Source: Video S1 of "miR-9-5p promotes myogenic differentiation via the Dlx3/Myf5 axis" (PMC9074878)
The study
The authors grow mouse C2C12 myoblasts, switch them from growth medium (10% fetal bovine serum) to myogenic medium (2% horse serum), and test how the microRNA miR-9-5p and the transcription factors Dlx3 and Myf5 affect differentiation into myotubes.

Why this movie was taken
It belongs to the basic description of the culture system, alongside still pictures of the cells at 0, 2, 4 and 6 days. The text places it after 6 days in myogenic medium. No transfection is mentioned for it, so the cells are probably unmodified. It is a single field of transmitted light, apparently phase contrast, with no fluorescent marker; colour tints carry no information. The paper does not identify the individual structures in this field. No clock is printed and the frame interval and playback speed are not stated; about half of the 648 frames are repeats. The scale bar is labelled in Chinese as 100 pixels, with no micrometre value given.

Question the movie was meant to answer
What, if anything, do the cells in an induced culture do over the recording, and is it the same across the field?

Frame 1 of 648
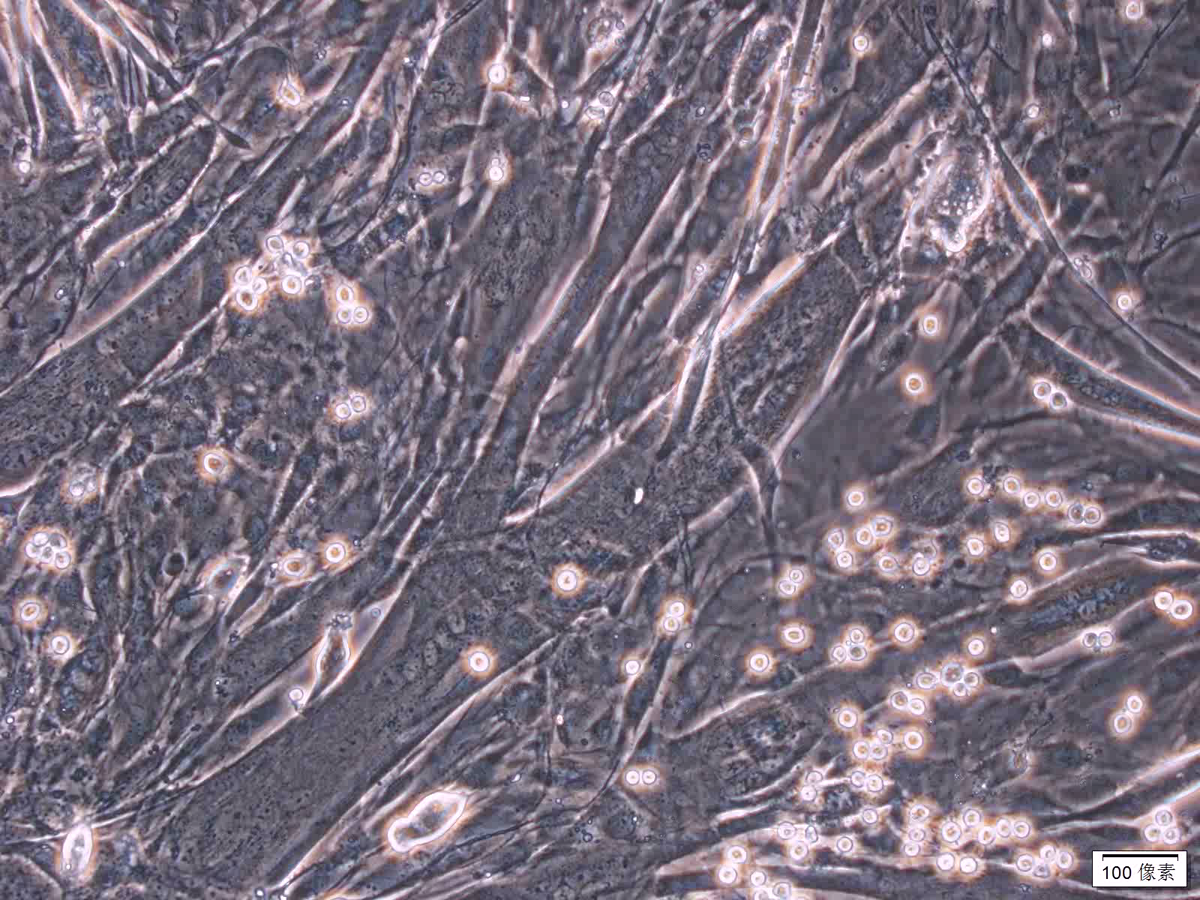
This culture is mouse muscle precursors that have probably spent six days in low-serum medium. Losing mitogens lets C2C12 myoblasts leave the cell cycle, and MyoD-family factors, including Myf5 and myogenin, drive the muscle programme. Cells then align, adhere and fuse into multinucleated myotubes that build sarcomeres, sarcoplasmic reticulum and excitation-contraction machinery. In other C2C12 cultures, mature myotubes can twitch spontaneously when membrane depolarisation releases stored calcium onto the myofibrils; morphology alone cannot show whether these have got that far.

Fusion appears well advanced but uneven. Broad, granular straps run diagonally through the centre and lower left, far wider than the neighbouring cells, and in the close-up several oval nuclei lie within one continuous cytoplasm, as expected of a syncytium. Thin spindle cells packed parallel between them are probably unfused myoblasts or slender myotubes. Small phase-bright round cells, single, paired or clustered and densest at lower right, are loosely attached or lie above the layer; they are probably detached or dying cells, though some could be dividing. No cross-striations can be resolved.

The movie can now test whether any myotube shortens, whether that repeats, and whether neighbours act together, alone or only get pulled passively. One still frame shows no activity.

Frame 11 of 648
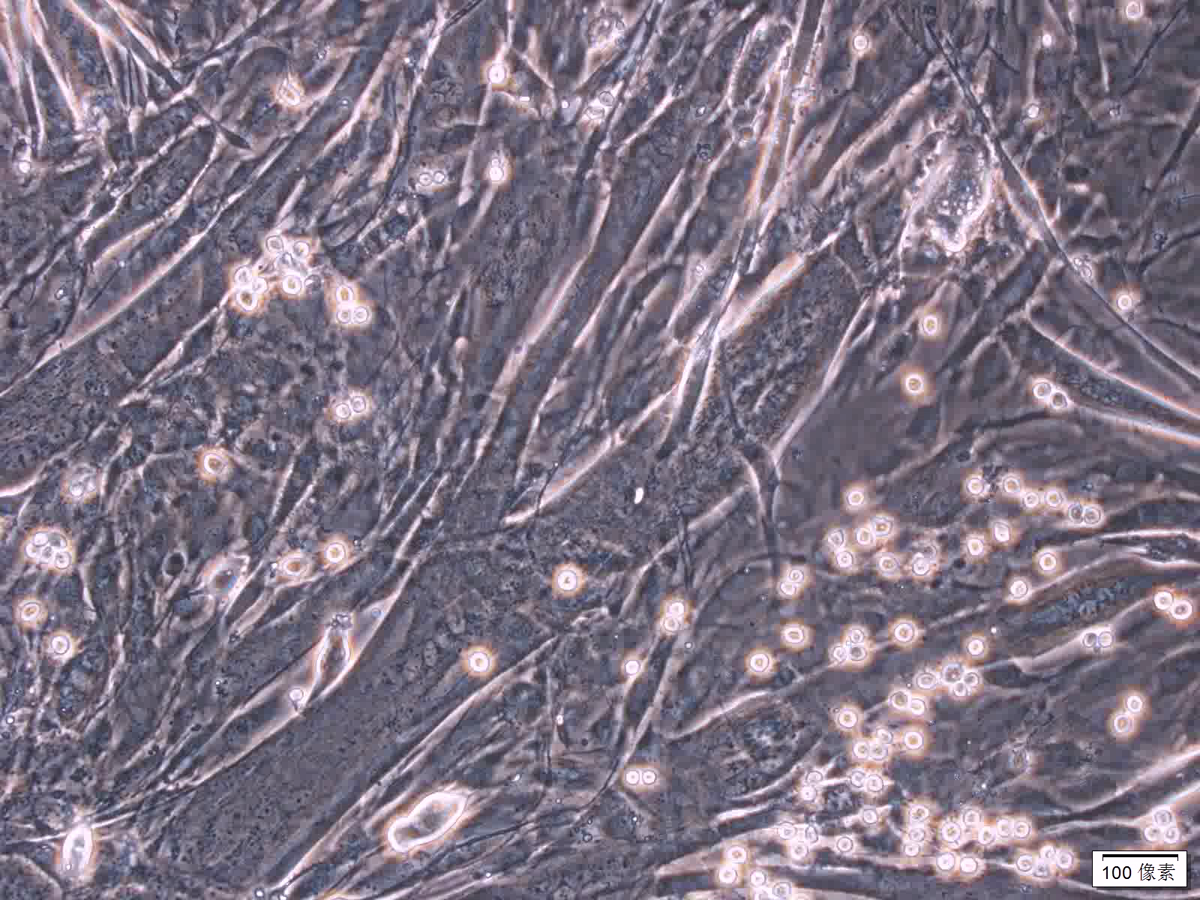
The central myotube twitches once and relaxes fully within this short stretch. Two round cells riding on its lower half are drawn together toward its upper end, while the granular cytoplasm of its upper half and a bright fleck near its middle move the opposite way, so the two halves close on a zone between them. The distance from fleck to nearer rider falls by about 4% and returns. Round cells just off the strap stay put, so stage drift or fluid flow cannot explain this.

This myotube therefore already has working contractile machinery. In other muscle cells, depolarisation releases sarcoplasmic-reticulum calcium, troponin–tropomyosin uncovers actin and myosin pulls; SERCA then clears the calcium and elastic recoil restores length. Neither calcium nor voltage is measured here. C2C12 myotubes kept long enough in low serum can contract spontaneously (PMC6555731). The rest of the culture is largely still.

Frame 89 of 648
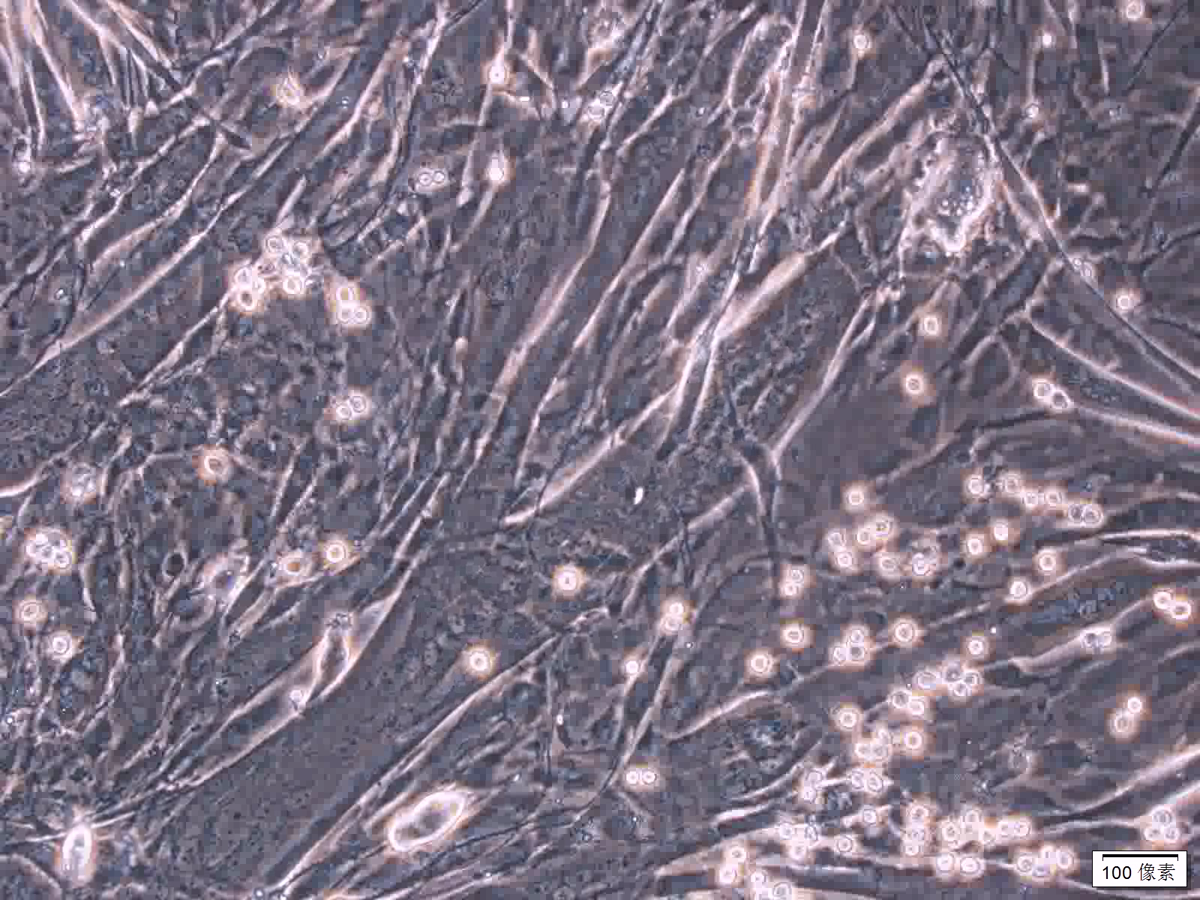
The central myotube beats rhythmically, with eight twitches in this interval, one about every ten frames, and it is relaxed again at the close. Each time the riding round cells rise, the upper half comes down to meet them, and both return. This explains why the cell ends with the same length and borders: it cycles without lasting shortening, contracture or detachment.

The even spacing and similar size of the twitches suggest a repeating all-or-none trigger. No nerve or stimulation is mentioned, so the trigger is probably intrinsic; in cultured rat myotubes, spontaneous action potentials accompany contraction (PMC5095645). Voltage is not recorded here, so this remains an inference.

Beside the lower stretch, a large phase-bright two-lobed cell slowly loses its waist, as though swelling or rounding up. It is probably a dying or loosely attached cell, and its change is far slower than the beating.

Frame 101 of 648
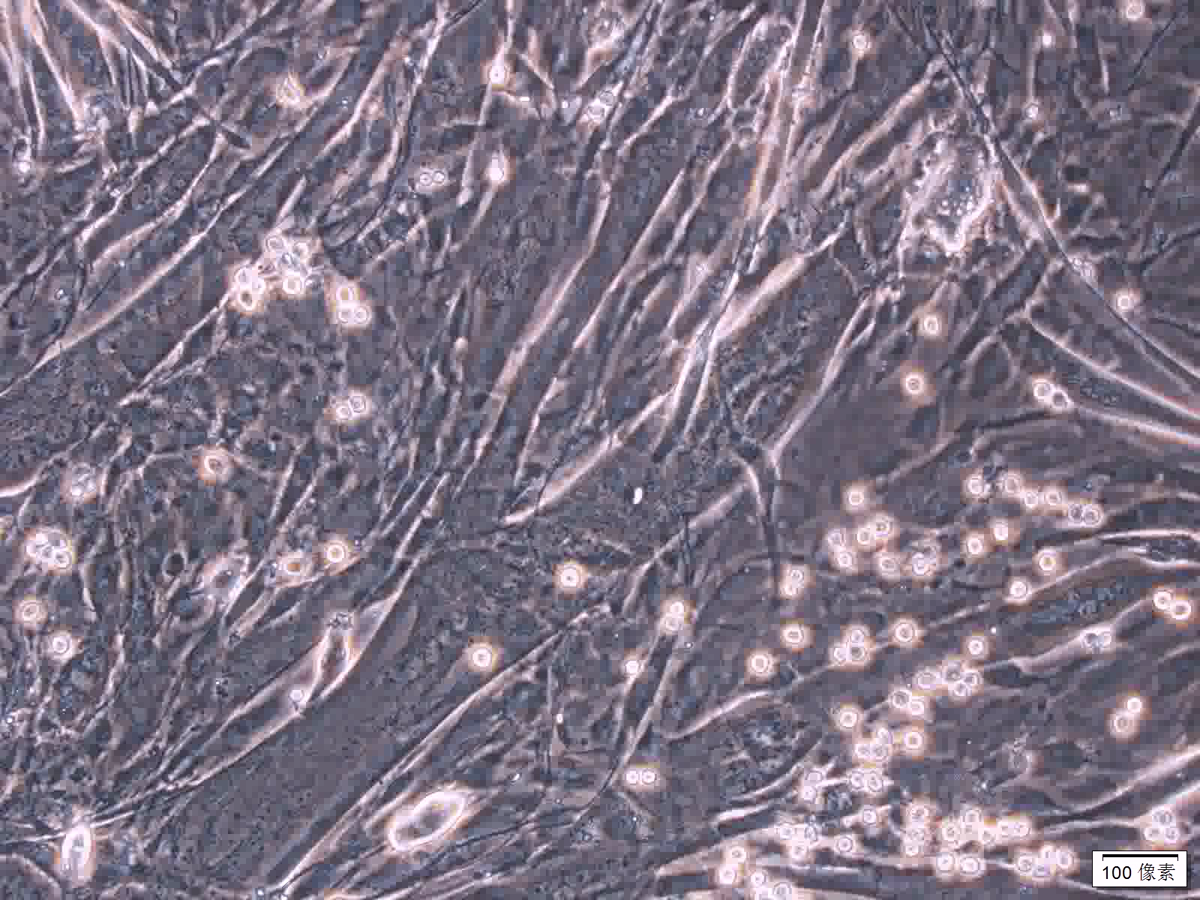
The central myotube completes one twitch and is caught fully shortened in a second at the close. The two riding round cells rise toward its upper end, drop back and rise again, while the fleck and upper cytoplasm move toward them. Round cells just off the strap hold nearly still.

The movement is greatest on either side of the middle and fades toward both ends of the strap. The middle stretch therefore shortens and the ends are drawn out, as expected if myosin pulls hardest near the middle while adhesions hold the ends. Stronger or better aligned sarcomeres there could explain this; uneven anchorage could too. The riders are passive markers of that force.

The second twitch follows the first at the same short interval as before, so the rhythm continues. Calcium and voltage are not measured.

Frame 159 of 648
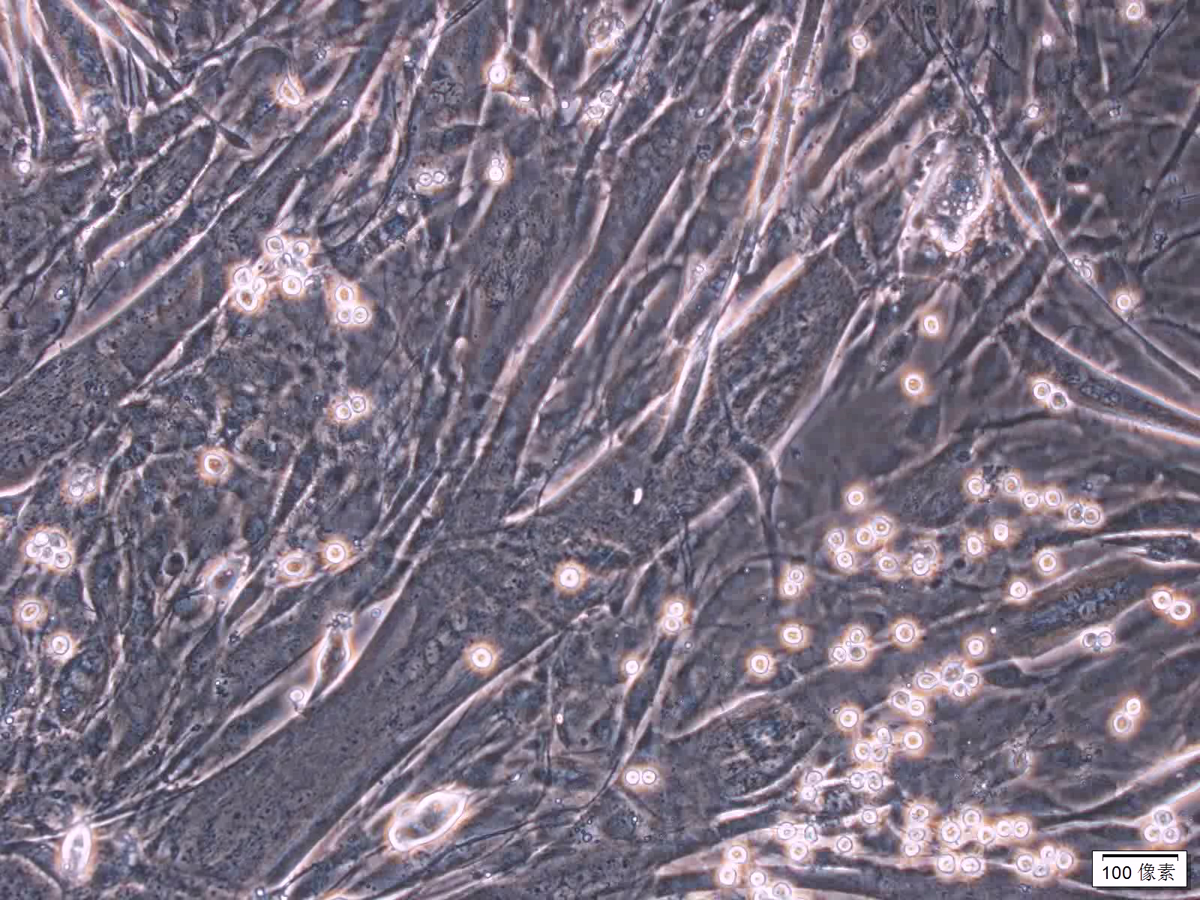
The central myotube relaxes from the twitch under way, beats five more times with full recovery, and is shortened again at the close. The riding round cells are pulled toward its upper end each time, against an opposite movement of the fleck and upper cytoplasm. The low position of the riders is rest, because the pull is abrupt and the return is slower, as in a twitch followed by calcium clearance and elastic recoil.

Oval nuclei within one granular cytoplasm again support fusion in the moving region; no striations are clear.

The large phase-bright cell beside the lower stretch now pushes out a small rounded bleb. Cortex giving way to internal pressure in a dying cell is the probable cause. Apoptosis accompanies C2C12 differentiation and may help it (PMC12678004), but no death marker is present here. Most of the round cells keep their places.

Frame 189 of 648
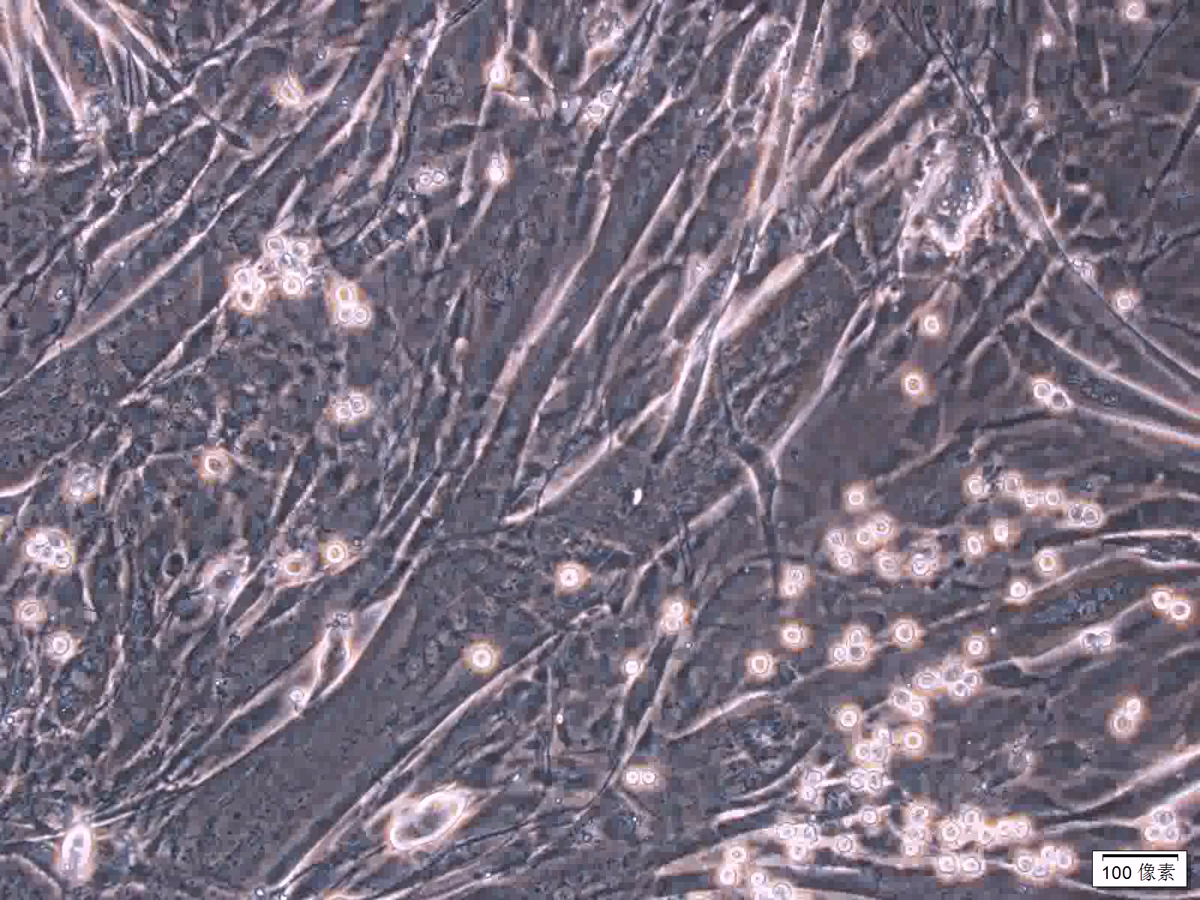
The central myotube releases, twitches twice more with full recovery, and is shortened again at the close. Release between pulls means force does not build into contracture.

The movement is not confined to this strap. A narrow strap in the upper part of the culture and the cells around the strap's lower-left end move in the same rhythm, by about a third of the riders' travel. The lower-left cells move partly away from the zone that shortens, and the narrow strap moves more than the cells lying between it and the central myotube, so simple dragging is not an obvious explanation. They could be contracting weakly in step, or be pulled through attachments that cannot be seen. In rat myotube cultures, neighbouring cells can fire together, perhaps through incomplete fusion (PMC5095645).

The crowded lower-right side does not move with the beat. The synchrony is therefore regional.

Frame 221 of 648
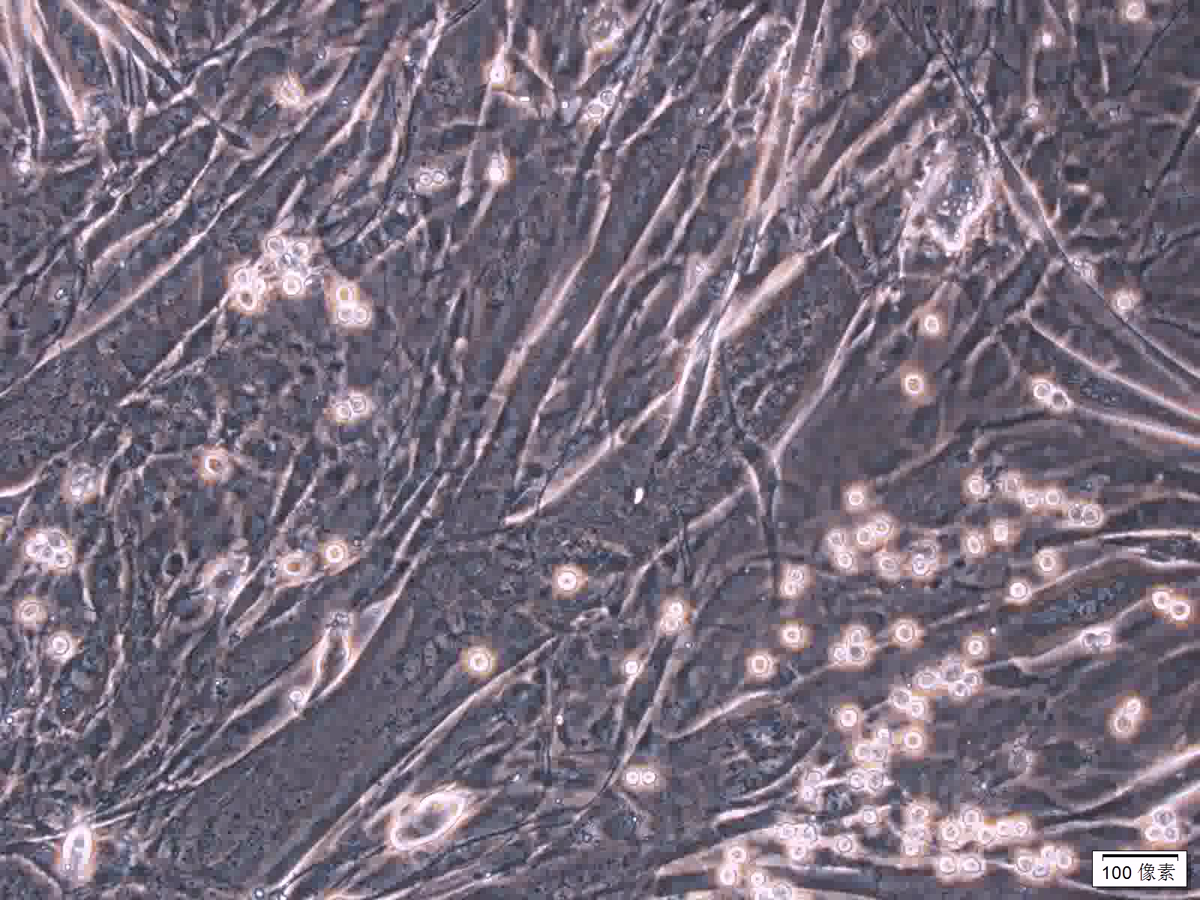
The central myotube relaxes, then twitches three more times at even spacing and is at rest by the close. The riding round cells and the fleck move toward each other in each twitch and part again, so the segment between them shortens while the riders are high and lengthens as they fall. There is no long hold in either position.

The upper half travels further than the riders do, although both turn around together. Softer anchorage at that end, or more force acting on it, would explain this; the shape of the motion alone cannot separate them.

The narrow strap in the upper part of the culture and the cells at the lower-left border still move in step, by much smaller amounts. Excitation may reach them, or tension may, but no signal reports which.

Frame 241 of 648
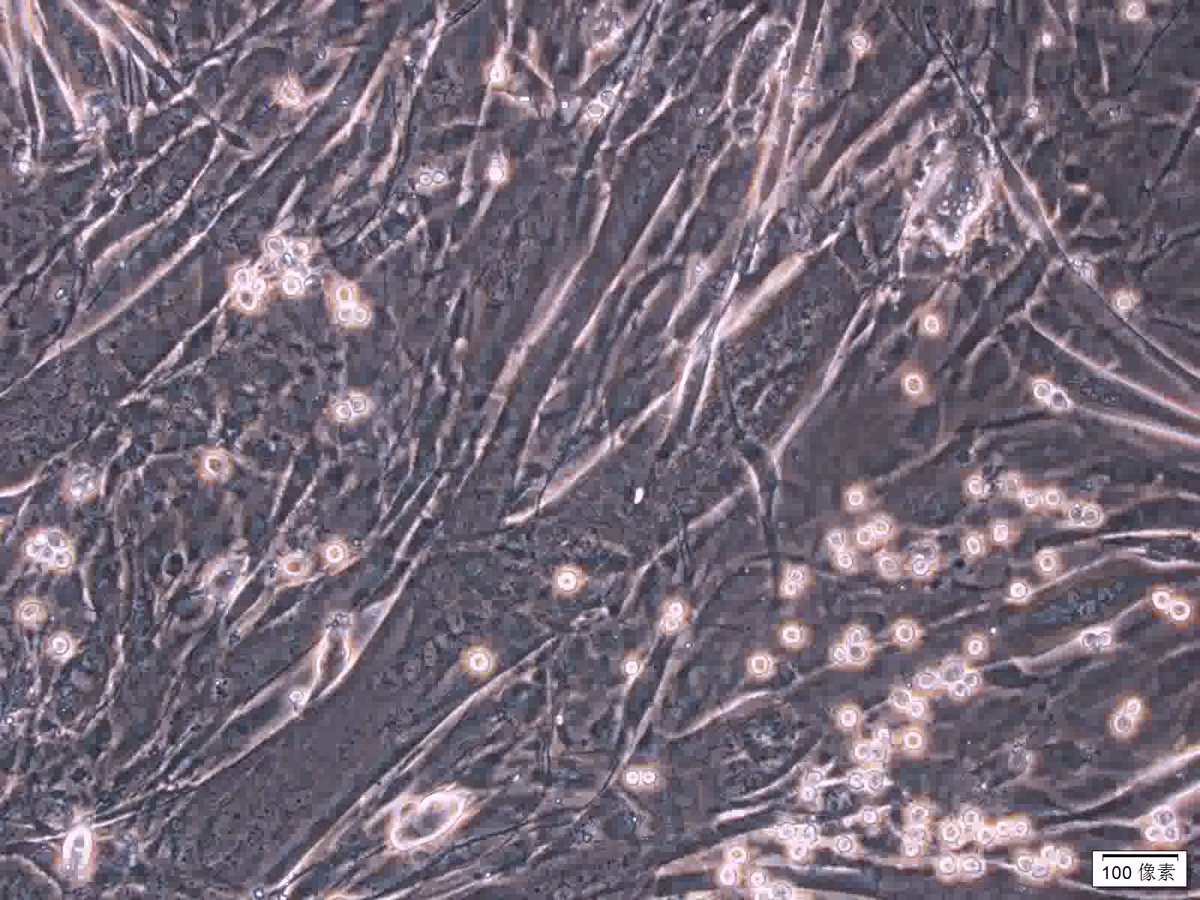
The central myotube twitches twice more, briefly, and recovers each time. Its riding round cells start low, are pulled toward the upper end, return, and repeat the movement, finishing where they began. The fleck and upper cytoplasm come the opposite way in both twitches, so the middle of the myotube shortens each time.

The high position is the active one: the riders reach it almost at once and fall back more slowly. That asymmetry fits rapid calcium release and crossbridge pull followed by slower calcium clearance and elastic recoil, though calcium is not measured. The cell spends a little under half of each cycle shortened.

Round cells just off the strap stay in place. The narrow upper strap and the lower-left border cells move slightly in step, so some mechanical or electrical link to the surroundings remains possible.

